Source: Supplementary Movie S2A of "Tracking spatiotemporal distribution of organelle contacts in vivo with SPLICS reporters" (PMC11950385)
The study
The authors use SPLICS, split-GFP reporters that fluoresce where two organelles lie close together, to film four kinds of organelle contact in zebrafish sensory neurons, Drosophila wing sensory neurons and mouse motor neuron-like cells.

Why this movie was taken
It is the raw Drosophila recording for short-range ER-mitochondria contacts. By lettering it matches Fig. 4A; the file carries no label or caption of its own. UAS-SPLICS-S-P2A ER-MT (attP16 insertion) is expressed with UAS/Gal4 in the neurons of a living adult fly, about 2 days old, CO2-anaesthetised and mounted with wings outstretched. The single panel shows the axon bundle of the wing nerve in the wing arch. Green is reconstituted SPLICS signal, with puncta reporting ER-mitochondria contacts; there is no other marker. Spinning disk microscopy at a stated 0.5 frames per second (2 s apart), so 61 frames span about 2 min. No scale bar or clock is printed in the frames.

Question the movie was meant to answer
How do ER-mitochondria contact puncta in these axons behave over time, and do any change position?

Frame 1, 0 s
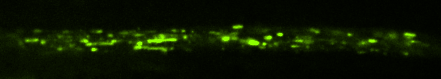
The wing nerve is a bundle of sensory axons carrying signals from the wing's sense organs toward the thorax. Each axon normally contains a continuous network of thin ER tubules and discrete mitochondria. In neurons generally, many axonal mitochondria stay parked, while others ride microtubules on kinesin or dynein. Where ER and mitochondrial membranes come within roughly 10 nm, they can exchange calcium and lipids, and ER can mark sites of mitochondrial division. SPLICS places one GFP fragment on each organelle, so fluorescence reports close apposition rather than either whole organelle. The recording asks whether these contacts stay put or travel; because split GFP, once reassembled, tends to stay together, motion will be easier to interpret than the loss of a contact.

At the start, the living axons already hold dozens of contacts spread unevenly along the bundle. Some are compact puncta; others are streaks aligned with the axons, probably apposition along the length of a mitochondrion, or several contacts lying too close to resolve. In the close-up, two strong elongated contacts flank a stretch with only weak, diffuse signal, probably contacts in axons outside the focal plane or sparse reporter. Neither motion nor direction of transport can be judged yet.

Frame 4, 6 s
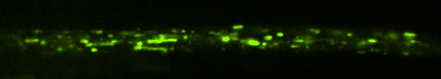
The axons hold their ER-mitochondria contacts in place over these 6 s. The compact puncta and long streaks keep their positions, lengths and spacing, including the paired streaks and the rounded contact beside them, and the small brightness changes are no larger than frame-to-frame flicker.

In other axons, motor-driven mitochondria commonly cover a few tenths of a micrometre to about a micrometre per second, so a sustained run should have carried a contact roughly a mitochondrion's length or more by now. None of the bright contacts does this, so they probably sit on parked mitochondria next to a locally stable stretch of ER. Mitochondria pausing between runs would look the same over so short a window, and faint contacts in the crowded bundle could move unnoticed.

The unchanged streak shapes also give no sign of mitochondrial division or fusion, though SPLICS outlines only the apposed membrane. Steady signal does not prove the tethers are stable, given how tightly reassembled GFP holds together.

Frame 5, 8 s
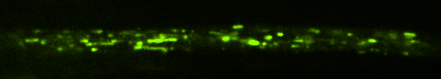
The axons still hold their ER-mitochondria contacts in place. The long paired contacts, the rounded one beside them and the small punctum past the end of the lower streak all keep their spacing through these 2 s. The only displacement is a very slight one that neighbouring contacts appear to share, which fits the nerve or the fly shifting slightly rather than motors pulling on individual mitochondria.

The short spur on the side of the upper streak changes outline a little but stays attached at the same point, and the change is within flicker. It is probably a separate contact, on another mitochondrion or in an adjacent axon, overlapping the streak at this resolution, so it gives no evidence of a mitochondrion branching or dividing. The parked-mitochondria reading holds, but 8 s is still too short to exclude long pauses between runs.

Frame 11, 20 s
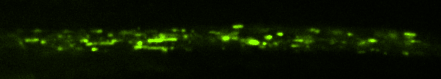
The axons still keep their bright ER-mitochondria contacts parked, now for 20 s in total. The paired streaks, the rounded contact beside them and the small punctum past the lower streak hold their spacing at every step, with no run, split or merger among them. The spur on the upper streak also stays put, its outline varying only within flicker, so it is a lasting feature rather than a mitochondrion passing by.

Longer immobility makes brief pauses less likely for these contacts, though not impossible. In other work on fly wing nerves, some mitochondria do travel in young adults, so transport machinery is probably present here. Moving mitochondria may carry too little SPLICS signal to stand out, or contact with ER may favour docking. The reporter could also add to that anchoring, since reassembled GFP physically bridges the two membranes; this movie cannot separate these possibilities.

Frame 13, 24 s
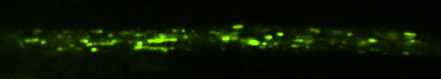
The axons show no visible change in their ER-mitochondria contacts over these 4 s, which extends the immobility of the bright ones to 24 s. The paired streaks, the rounded contact and the small punctum past the lower streak keep their spacing, and the shared slight shift again fits movement of the whole nerve rather than transport.

The lower streak is uneven along its length, with a strong end and a weaker, beaded body. Its beads vary only within flicker, so they do not show contacts forming or sliding. The pattern probably reflects patchy ER apposition along one long mitochondrion, or several short mitochondria parked in a row; without a mitochondrial marker, the two cannot be told apart.

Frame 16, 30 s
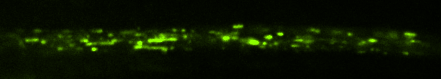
The axons keep their ER-mitochondria contacts in place, so the bright ones have now stayed parked for 30 s. This holds along the whole imaged stretch of nerve: the isolated contact at the bundle's edge and the well-separated puncta beyond the paired streaks keep their spacing as faithfully as the crowded ones. Because these contacts stand apart from their neighbours, crowding cannot be hiding a run. Brightness is less uniform: signal at the far end beyond the paired streaks is about 8% lower than at the start, while signal on their other side is almost unchanged. A difference spread along the nerve like this fits bleaching plus a slight focal tilt better than contacts loosening one by one.

Immobility across so much of the bundle suggests a general state of these contacts rather than one local obstruction, probably mitochondria docked on the cytoskeleton beside a stable ER network. CO2 anaesthesia alone is an unlikely cause, because in CO2-anaesthetised flies of similar age about 30% of wing-nerve mitochondria still made directed runs during 3 min of filming, while the rest stayed still [PMC4732301]. The contacts here behave like that stationary majority. With no mitochondrial marker to show whether other mitochondria are moving, this movie cannot tell whether transport is unusually slow in this fly or whether ER-contacted mitochondria are selectively parked.

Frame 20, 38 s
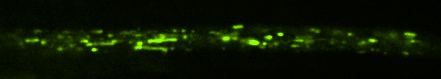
The axons keep their bright ER-mitochondria contacts parked through these 8 s, now 38 s in all. The paired streaks, the rounded contact and the separated puncta further along the nerve hold their spacing, and the only displacement is a tiny one that neighbours share, as expected if the whole nerve moves.

The streaks also keep both ends in place, including the bent far end of the lower one, so the apposed zones are not detectably lengthening, shrinking or sliding. In other cells, ER tubules can extend and slide along microtubules within seconds while staying attached to mitochondria. Here the ER at these sites is probably as stationary as its partner, though remodelling below the resolution limit, or ER movement away from the contact, would be invisible. Reassembled GFP may help to hold the zone's extent fixed. The rounded contact stays against the strong end of the lower streak without merging, so their closeness is no evidence of fusion.

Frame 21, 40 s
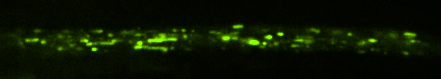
The axons keep their bright ER-mitochondria contacts parked through these 2 s, now 40 s in all. The paired streaks, the rounded contact, the spur and the small punctum past the lower streak share one tiny displacement, and it runs across the nerve rather than along it. Motors pull mitochondria along microtubules, which lie lengthwise in axons, so a sideways shift common to neighbours points to the nerve or fly moving, not to transport.

The dip in signal between the rounded contact and the strong end of the lower streak is slightly clearer now. This is within flicker and does not show the two separating, but it fits the earlier reading of two distinct contacts lying close together, perhaps in adjacent axons. Nothing here shows a contact forming, dissolving or starting a run, though a slow or rare mover could still appear later.

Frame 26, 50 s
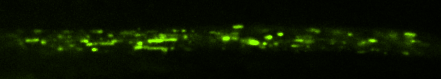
The axons show no visible change in their ER-mitochondria contacts, so the bright ones have now stayed parked for 50 s. The paired streaks, the rounded contact and the isolated contact at the bundle's edge keep their spacing, apart from the tiny sideways shift they share. The spur's outline and the faintest puncta vary only within flicker.

No contact convincingly appears or disappears either, but this says little about how fast tethers form or break. In other work, the split-GFP chromophore matures only after its fragments join, typically over minutes or longer, so a newly made contact would probably stay dark during a recording this short. Reassembled GFP, in turn, can keep reporting an old one. The fluorescent population is therefore mostly apposition established before filming began. Position is what this reporter can follow on this timescale, and for the bright contacts the answer so far remains immobility.

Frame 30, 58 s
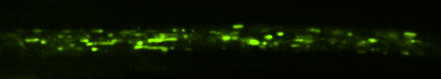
The axons keep their bright ER-mitochondria contacts parked through these 8 s, now 58 s in all. The paired streaks, the rounded contact and the small punctum past the lower streak hold their spacing. Changes in the spur and beads stay within flicker, and the small displacement is again one that neighbours share.

Close contact with ER could itself help to keep a mitochondrion parked. In other neurons, raised local calcium acts through Miro, the outer-membrane protein that links mitochondria to their motors, to halt transport, and ER is a calcium source at such contacts. That would fit mitochondria staying where the two organelles meet, but it is a guess, since this movie reports neither calcium nor motor attachment. Docking could equally come first, with the long stay then giving ER time to build extensive apposition.

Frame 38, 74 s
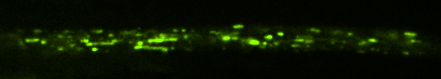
The axons keep their bright ER-mitochondria contacts parked through these 16 s, now 74 s in all. The paired streaks, the rounded contact and the separated puncta further along the nerve hold their spacing, with no run, split or merger. Even at a few tenths of a micrometre per second, a sustained run would by now have covered many mitochondrial lengths, so these mitochondria are probably anchored rather than pausing briefly.

What anchors them is unknown here. Mammalian axons use syntaphilin to fasten mitochondria to microtubules, but flies have no clear counterpart, so detachment from the Milton-Miro motor complex, other cytoskeletal links or ER tethering itself are the likelier candidates.

The weaker body of the lower streak looks slightly dimmer than at 58 s, while its ends stay in place. Bleaching or a small focus change could explain this, so it is not evidence that the apposition is loosening.

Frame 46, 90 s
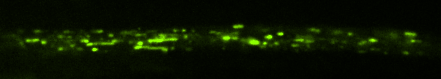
The axons show no change in where their ER-mitochondria contacts lie, so the bright ones have now stayed parked for 90 s. The paired streaks, the rounded contact and the separated puncta further along the nerve keep their spacing. The lower streak's weaker body fades by only another 2% or so, close to the slow dimming of the whole nerve, and its strong end becomes about 5% brighter over the same 16 s. Because contacts toward the far end beyond the paired streaks fade while several on the other side hold or brighten, the pattern fits bleaching plus a slow tilt of the nerve through the focal plane, and gives no evidence of apposition coming apart or growing.

Parked contacts spread along the nerve could serve as fixed local stations. In other neurons, mitochondria beside ER take up calcium released from it, which can boost ATP production, and the two membranes exchange lipids. Such sites would probably supply each axon segment without waiting for a passing mitochondrion, but SPLICS reports only proximity, so this movie cannot show whether these contacts are active.

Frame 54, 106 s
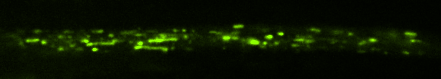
The axons show no visible change in their ER-mitochondria contacts, so the bright ones have now stayed parked for 106 s. The paired streaks, the rounded contact and the separated puncta further along the nerve keep their spacing. Around 98 s, the rounded contact and the strong end of the lower streak briefly look more joined, but they are distinct again afterwards, so this is not fusion.

The bright contacts also show no detectable jitter of their own beyond the shift that neighbours share. An organelle released from its motors but otherwise free could still wander or be nudged by passing cargo, so this stillness fits physical restraint better than mere lack of motor drive. The restraint is probably cytoskeletal or ER tethering, although crowded, narrow axons could also confine something as large as a mitochondrion, and wandering below the resolution limit would be missed.

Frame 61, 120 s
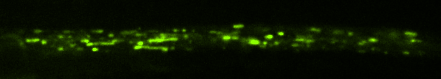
The axons end the recording with their bright ER-mitochondria contacts still parked, about 2 min after it began. The paired streaks, the rounded contact, the spur and the isolated contact at the bundle's edge keep their spacing; over the whole movie the nerve has crept along its own axis by only 2-3% of the upper streak's length, carrying all of them together. Brightness has drifted apart: since the start, contacts at the far end beyond the paired streaks have lost about a fifth of their signal, while those on the other side have typically gained about a tenth. This gradient fits bleaching plus a slow tilt through focus, so it is not evidence of contacts dissolving or forming.

For these contacts, then, the movie's answer is stable position: none visibly runs, divides or merges. No sustained run stands out among faint contacts either, although short or very slow moves in the crowded bundle could still pass unnoticed, and mitochondria without SPLICS signal are invisible. The simplest reading is a long-lived population of docked mitochondria, each held close to a stationary stretch of ER, probably as local sites of calcium and lipid exchange. A mitochondrial marker in the same axons would show whether ER-contacted mitochondria are selectively parked or whether transport is slow in general. The reporter's own bridging would need a separate control; CO2 anaesthesia is a weaker concern, since mitochondria run in similarly anaesthetised flies [PMC4732301].

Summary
The wing nerve's sensory axons contain ER tubules and mitochondria. Where their membranes come within roughly 10 nm, they can exchange calcium and lipids, and SPLICS reports this proximity as reassembled GFP. At 0 s the axons already hold dozens of contacts, from compact puncta to streaks aligned with the axons. From 0 to 120 s the bright ones stay parked: the paired streaks, the rounded contact beside them and the isolated contact at the bundle's edge keep their spacing, with no visible run, division or fusion. Neighbours share a slow creep along the nerve, totalling 2-3% of the upper streak's length, and small sideways shifts, so these fit nerve or fly movement rather than transport. The nerve's signal falls by about 8% overall, but unevenly: contacts at one end fade by about a fifth while those at the other typically gain about a tenth, which fits bleaching plus a slow focal tilt. These contacts probably mark docked mitochondria beside stable ER. Bridging by reassembled GFP may add to the stillness. CO2 anaesthesia alone is an unlikely cause, because about 30% of mitochondria make directed runs within 3 min in the wing nerves of similarly anaesthetised young flies [PMC4732301]. Because new GFP matures slowly, the fluorescent contacts mostly predate filming.

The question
The movie answers the question largely for position. Bright, separable contacts persist and hold position for about 2 min. I saw no convincing directed movement, and a steady run lasting 40 s should have stood out even at under a tenth of the bright contacts' brightness. Short moves, or very slow ones, among faint and crowded puncta remain possible. Behaviour over time is answered less well: slow brightness changes exceed flicker in most contacts, but their gradation along the nerve points to focus and bleaching. Lifetime is not answered, since reassembled GFP can outlast a natural contact and new ones may mature too slowly to appear. Without a mitochondrial marker, the movie cannot say whether contacted mitochondria move less than others.

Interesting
First, many contacts are long streaks along the axon, and the lower paired streak is beaded. This could mean patchy ER apposition along one mitochondrion or several mitochondria in a row. The reporter may also extend contacts, as split GFP sometimes does in yeast [PMC5906596]. The shape is clear; its cause is uncertain. A mitochondrial marker with super-resolution or electron microscopy would distinguish them.

Second, none of the bright contacts runs, although about 30% of all mitochondria in this nerve do so in other work on young flies [PMC4732301]. ER contact might select for, or cause, parking; moving mitochondria might instead pass too briefly beside any ER tubule for GFP to assemble. Confidence in either is low. Filming a mitochondrial marker together with SPLICS, and with a reversible contact reporter, would test it.

Third, the lower streak's strong end brightens by about 20% by the end of the movie while its weaker body fades by about 5% and the far end of the upper streak fades by about 20%. Real local growth or loss of apposition could do this, but so could slow tilting of the nerve, which is likelier because brightening and fading are graded along the bundle. Confidence in a biological change is low. Fast z-stacks would settle it.

